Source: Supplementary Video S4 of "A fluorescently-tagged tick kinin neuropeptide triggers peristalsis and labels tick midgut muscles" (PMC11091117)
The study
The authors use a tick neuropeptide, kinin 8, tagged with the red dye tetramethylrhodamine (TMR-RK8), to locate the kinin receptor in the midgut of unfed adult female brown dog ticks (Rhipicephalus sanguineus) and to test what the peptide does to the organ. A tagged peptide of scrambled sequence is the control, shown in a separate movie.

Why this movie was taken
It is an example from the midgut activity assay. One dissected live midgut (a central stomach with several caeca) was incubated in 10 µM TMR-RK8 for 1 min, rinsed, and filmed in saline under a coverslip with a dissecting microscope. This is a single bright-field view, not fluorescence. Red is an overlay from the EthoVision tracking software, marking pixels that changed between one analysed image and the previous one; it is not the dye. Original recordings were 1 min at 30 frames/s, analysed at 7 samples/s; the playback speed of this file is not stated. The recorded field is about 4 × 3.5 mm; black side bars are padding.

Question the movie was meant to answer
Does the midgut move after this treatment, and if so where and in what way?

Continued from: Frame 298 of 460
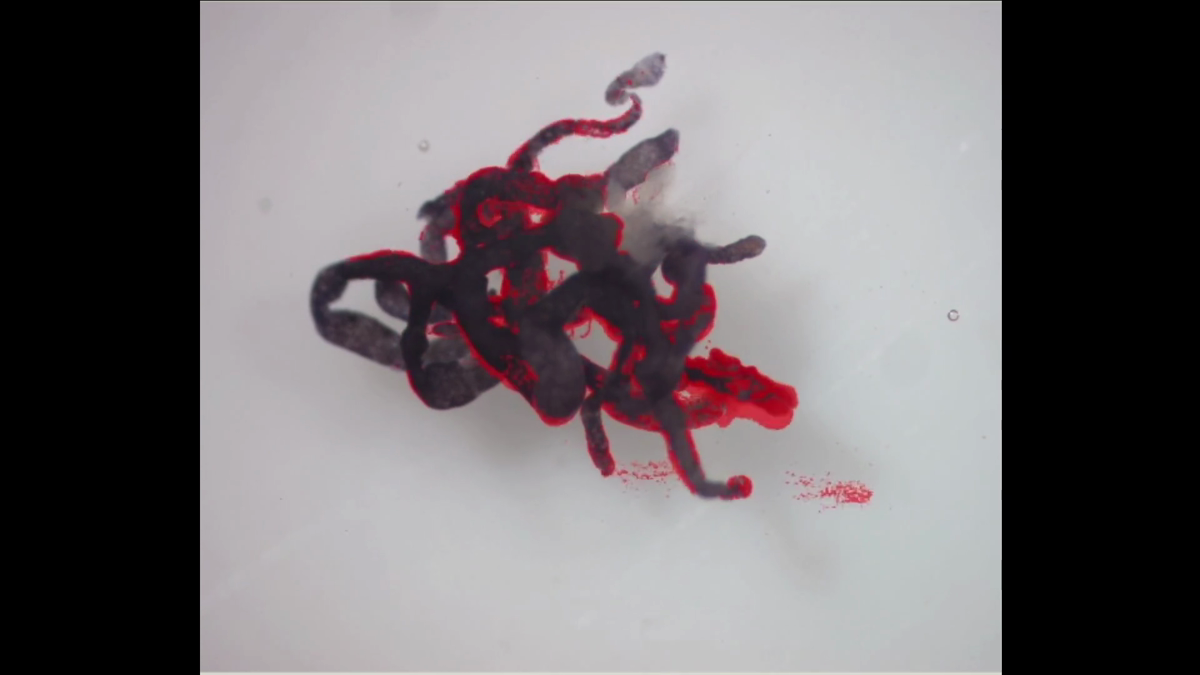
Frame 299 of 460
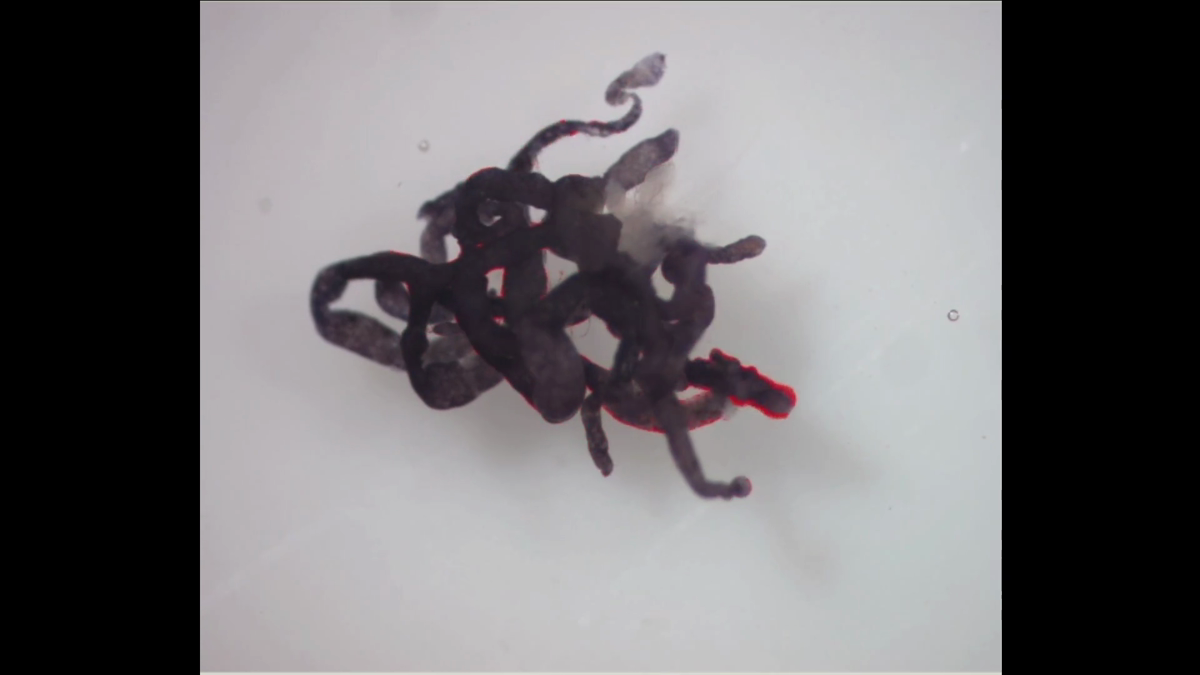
The midgut's muscle has not suddenly relaxed: the organ holds nearly the same shape while the overlay collapses almost everywhere, so what fell is the change between samples. The knobbly caecum stays extended away from the hooked one, and the curved loop keeps its outer bulge and the pinch below it. A pause at the end of the stroke could explain part of the drop, but such a simultaneous loss across the organ more probably reflects uneven sampling intervals, as suspected earlier.

The remaining change is still local. It outlines both edges of the knobbly caecum and the lower edge of the branch beneath it, with traces along the slender shaft and central branches, so small movements probably continue there. Clear saline now lies along the knobbly caecum's hooked-facing side, supporting the earlier reading that the broad strip was mostly vacated space. The saline streaks disappear while the blurred shadows remain, so they may also have depended on the sampling interval.

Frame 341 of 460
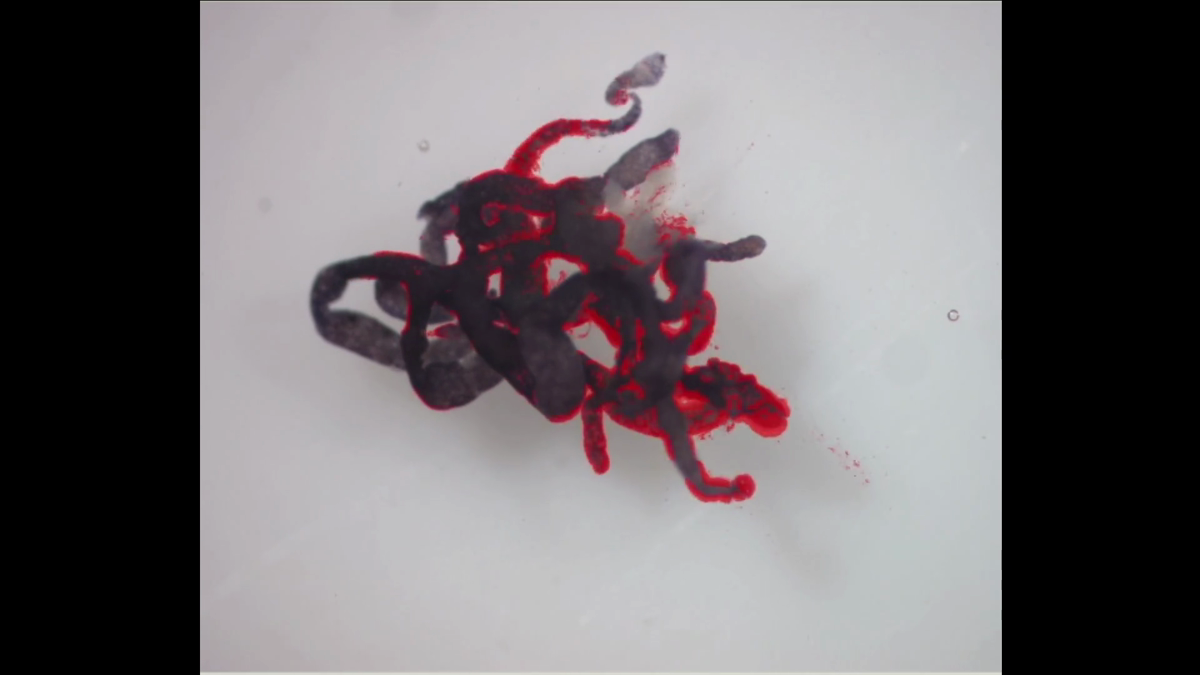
The midgut runs through two more strokes, and the curved loop follows the knobbly caecum closely. The knobbly caecum swings toward the hooked one and stays drawn in for a while, extends and narrows again, then makes a quick second inward stroke near frame 336. By the end it is already lengthening and swinging back outward. During the first stroke the curved loop's lower part bows outward and opens a wide gap on its inner side, which nearly closes during the extension. After the second stroke the gap reopens only as the knobbly caecum returns, so the loop lags it by a few frames. That order suggests excitation or contents passing from one branch to the next, though pulling at their junction could also contribute. It tempers my view that the loop's changes are purely local constriction.

As the loop first bows, the base of the small caecum beside the pale tissue lifts about 10 µm, probably pulled by the loop. The slender shaft stays active while its pale tip holds position. The far loop's upper limb arches and flattens once, but its outer bend remains still, again arguing against whole-dish drift. The final spread of overlay over hooked caecum and central branches, whose outlines hardly shift, may partly reflect a longer sampling interval.

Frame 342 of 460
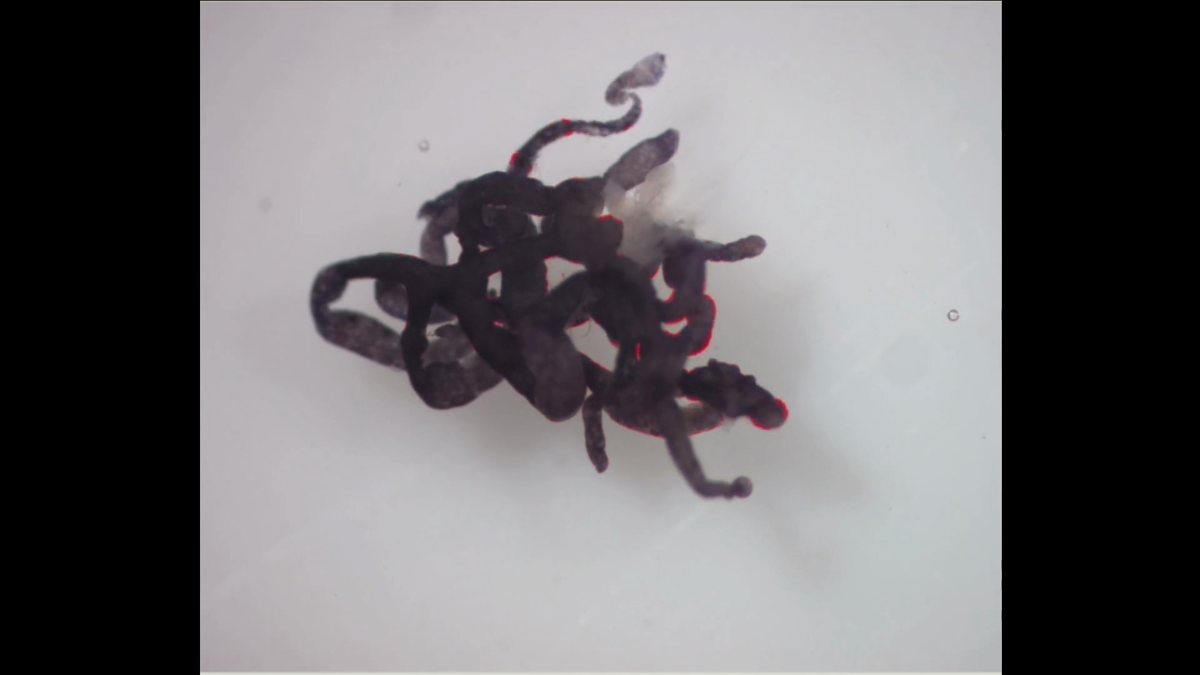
The midgut holds almost the same posture from one frame to the next while the overlay collapses, so uneven sampling probably accounts for much of the drop, as in the earlier collapse. The knobbly caecum is no longer at the peak of its stroke: it is slimmer than it was a few frames ago and already most of the way back from the hooked one, so its longitudinal muscle is probably letting go. The gap inside the curved loop is still wide open, which fits a loop that contracts slightly later. The hooked caecum, short caecum and pale tissue lose nearly all their marking without clearly moving back, which supports the suspicion that the last broad spread overstated their activity.

The remaining change probably shows where the wall is still moving most: a crescent around the knobbly caecum's rounded end, both faces of the curved loop, the lower edge of the branch beneath, and small patches on the slender shaft. The knobbly caecum's uncovered outline is clearly lumpy even as it lengthens, so fixed folds probably contribute along with bunching of the wall.

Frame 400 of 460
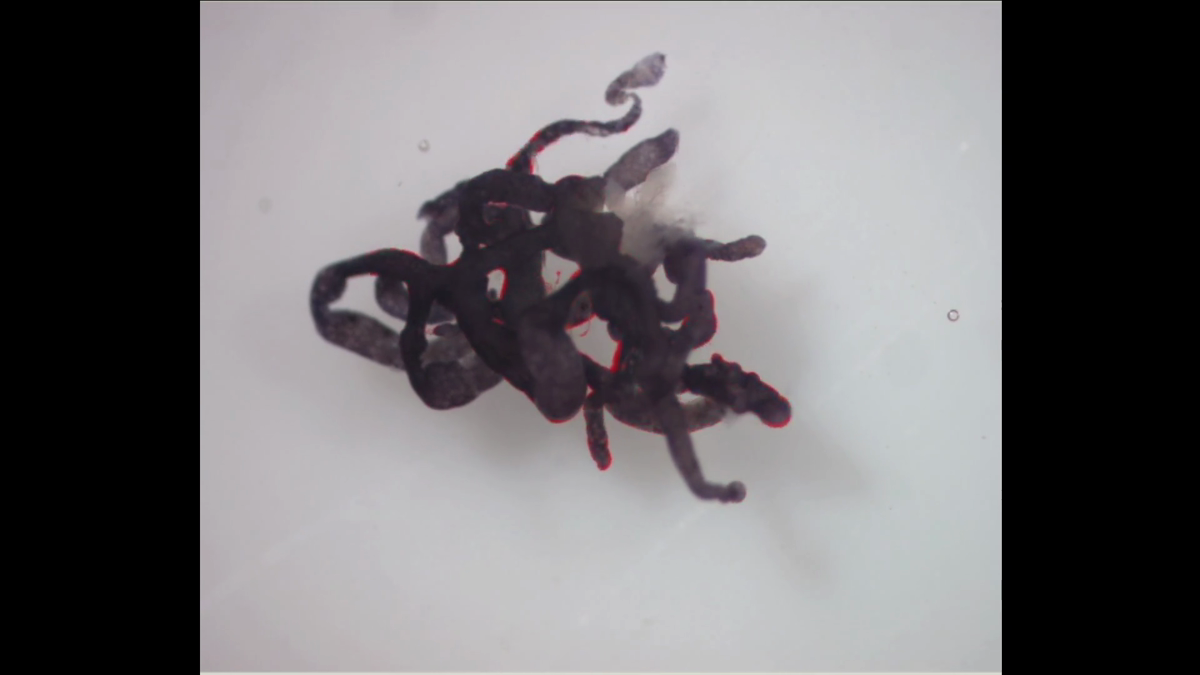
The midgut's movement reaches its thick central branches more clearly, while the peripheral caeca keep cycling. The knobbly caecum swings toward the hooked one near frame 362, eases back, swings in again near 388 and ends longer and farther out, still at its usual spacing. The curved loop's inner gap narrows, reopens after each stroke, and ends narrower than it began; the delay explains why the two can look out of step.

The clear space between the central branches widens around both strokes and narrows in between and again at the end, probably because muscle shortening draws one branch's wall aside, although sliding or tilting could contribute. A small slit beside it opens and closes in the second half. The fine strands there are probably tugged. The slender shaft's pale stretch darkens while its base becomes mottled, consistent with circular muscle pushing contents toward the tip, which holds position.

The short caecum swings about 70 µm toward the hooked one and back, then makes a smaller second swing, and the hooked tip drops roughly 50 µm away from the knobbly caecum as the first stroke begins. One organ-wide surge in the overlay fades quickly, perhaps inflated by sampling. The far loop's upper limb is arching at the end, while its outer bend remains still.

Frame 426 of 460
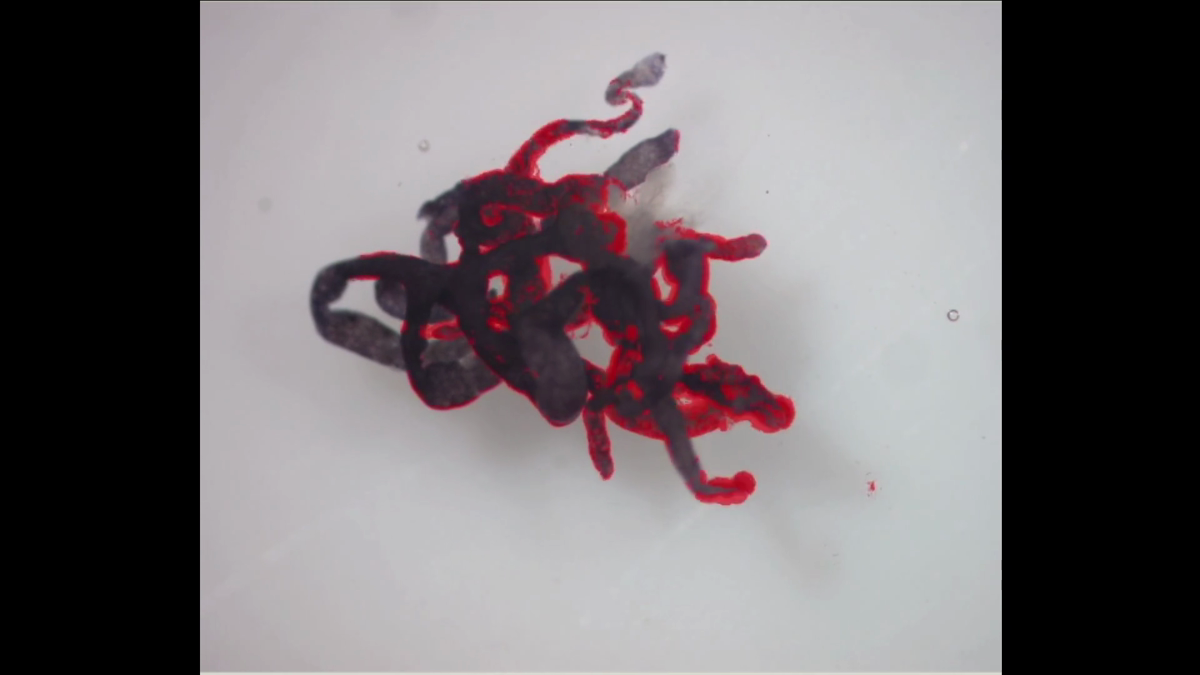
The midgut completes another stroke, and the hooked caecum again makes a clear movement of its own. The knobbly caecum swings slowly toward the hooked one, deepest near frame 417, then returns to about its starting position, consistent with shortening and recoil. The hooked tip stays put through nearly all of this, then shifts late toward the knobbly caecum as that caecum swings outward, much as in the bout before frame 216. Muscle in its bend probably fires, although a pivot of both caeca on their shared base is possible.

The short caecum lengthens early, as the knobbly one starts inward, and does not follow its return, which loosens their earlier pairing. The curved loop's upper shaft narrows while its lower part bulges, then widens and narrows again, supporting circular muscle shuttling contents to and fro. The small caecum beside the pale tissue rises at its base as the loop bulges and is easing back by the end, so the loop probably pulls it. The far loop's upper limb arches and then flattens.

The final organ-wide surge includes these real displacements, but sampling may inflate it across the central mass. The far loop's outer bend and slender tip hold position.

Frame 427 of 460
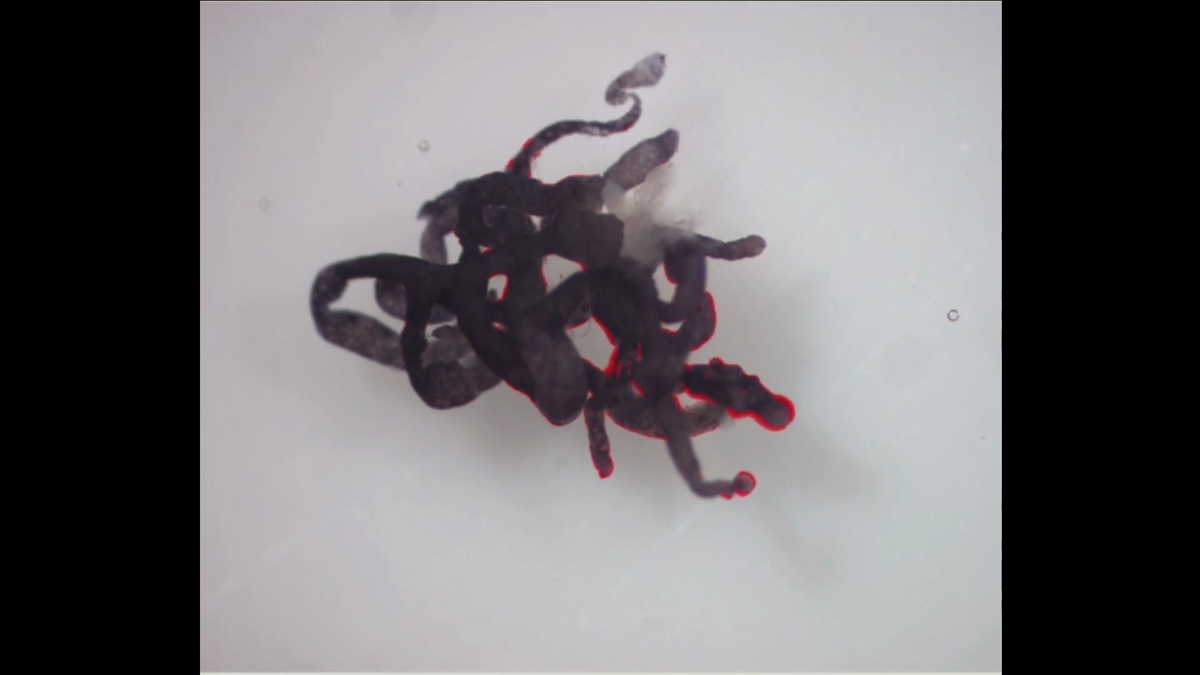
The midgut holds its posture while the overlay collapses across the organ, so its muscle has not suddenly let go. As in the two earlier collapses, uneven sampling probably explains much of the drop. The pale tissue loses its marking without shifting, so the last surge probably overstated movement there, whereas the small caecum at its edge is still easing back by a few micrometres.

What remains points to the wall that is probably still moving. The hooked caecum stays marked around its rounded tip, which creeps a little closer to the knobbly caecum, while its shaft is clear; this favours muscle in the bend or tip over a pull passed along the shaft. The knobbly caecum is outlined along both edges and round its end, and clear saline now shows in part of the strip beneath it, consistent with space vacated on its outward return. The curved loop's outer bulge, the walls of the central gap, the slender caecum's base and the short caecum's end keep thinner traces, so low-level activity probably continues in several branches.

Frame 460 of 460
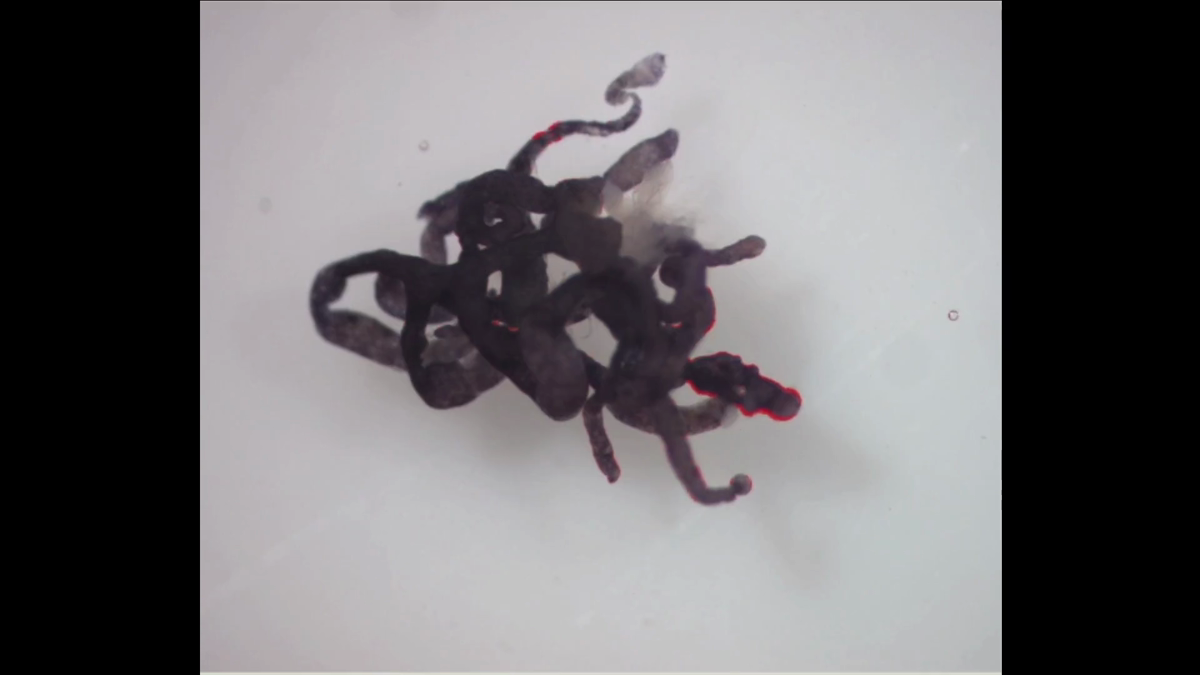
The midgut is still cycling when its continuous record stops at frame 457; the last three frames jump, between one frame and the next, to a posture almost identical to the opening one. That jump is a cut or loop in the file, not recoil, so it says nothing about the muscle. Before it, the knobbly caecum finishes extending, then makes a fast inward stroke peaking near frame 441, thickens, and is still drawn in when the record stops. The hooked caecum first rises slightly closer to it, then swings about 75 µm away during and after the stroke, so both turn the same way, probably on their shared base. The short caecum draws back a little, then extends.

A slit opens between the central branches and closes as the knobbly caecum strokes inward, again showing movement of the thick wall. The curved loop's lower gap opens some frames after the stroke, and the small caecum beside the pale tissue lifts at its base while its tip moves less, probably pulled by the loop. In the slender caecum, mid-shaft narrows and bulges first and activity then lies nearer the base, so no wave toward the tip is shown. The far loop barely moves in this stretch.

The treated organ therefore shows repeated, reversible, regional movement, probably muscular, but attributing it to kinin requires the scrambled-peptide control.

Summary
The tick midgut is a branched epithelial sac. From other work, a thin mesh of circular and longitudinal visceral muscle wraps it and mixes its contents. Here the organ moves from the first frames to frame 457, where the continuous record ends; the last three frames jump back to the opening posture and are a cut or loop, not behaviour. The knobbly caecum is rhythmic: it shortened, thickened and swung toward the hooked caecum about 16 times, one stroke every 28 frames or so (range about 23–35), with tip travel up to roughly 150 µm. If the file spans the one-minute recording, that is a stroke about every 4 s. Longitudinal contraction and recoil probably drive it. The curved loop bulged inward with these strokes and its lower gap opened about five frames later (80, 137, 167, 314, 343). The hooked caecum swung less often (45–57, 206, 430), usually turning the same way as the knobbly one, which suggests a shared pivot. The short caecum made wide, slower swings. The slender shaft beaded while its tip held position (79, 137, 280). Central gaps opened and closed, most clearly late (380–445). The far loop's upper limb arched and flattened slowly (100, 150, 235, 315, 408), though its outer bend hardly moved. Overlay surges and collapses (298–299, 341–342, 426–427) came with larger steps between frames, which faster movement or uneven sampling could both give.

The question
Yes, the midgut moves after this treatment, repeatedly, reversibly and regionally: rhythmic swinging with length and width changes in the knobbly caecum, bending and pinching in the curved loop, beading of the slender shaft, and slower movement of the short caecum and the far loop's upper limb. The fixed outer bend of the far loop argues against whole-dish drift. How it moves is answered only partly, because active contraction and passive pulling cannot always be separated; the lag from knobbly caecum to curved loop hints at spread between neighbours, but no wave along the whole gut is shown. Whether kinin caused it is not answered by this movie, which has no pre-peptide view. In the companion movie S5, presumably the scrambled-peptide control, the tracking overlay is empty in nearly every frame and the organ hardly moves, which fits a peptide effect, but that is one organ against one. A kinin receptor on the outer surface of the midgut in a related tick [PMC6692460] makes a muscle target plausible.

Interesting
1. The knobbly caecum keeps a steady beat without obvious fatigue although free peptide was rinsed away, and the curved loop follows it after a short delay. Lasting receptor signalling could switch on, or speed up, an intrinsic muscle pacemaker. I am confident of the rhythm and moderately confident of the lag, but unsure of the mechanism. Test with a pre-peptide baseline, longer washout, a dose series, receptor knockdown and calcium imaging of muscle.

2. Regions run at different tempos: the knobbly caecum is fast, the short caecum and the far loop's upper limb are slower, and the far loop's outer bend is still. Muscle density, excitability or receptor number may differ, although tethering could also matter. I am confident of the pattern but not its cause. Test by filming several midguts, staining the same organs for actin and receptor, and filming separated caeca.

3. The slender shaft's dark and pale stretches shift while its tip stays put, and late activity lay in mid-shaft before it lay near the base. This looks more like local mixing than a wave toward the tip. My confidence is moderate for moving contents and low for any direction. Test with luminal beads and position–time plots of shaft width from unoverlaid video.

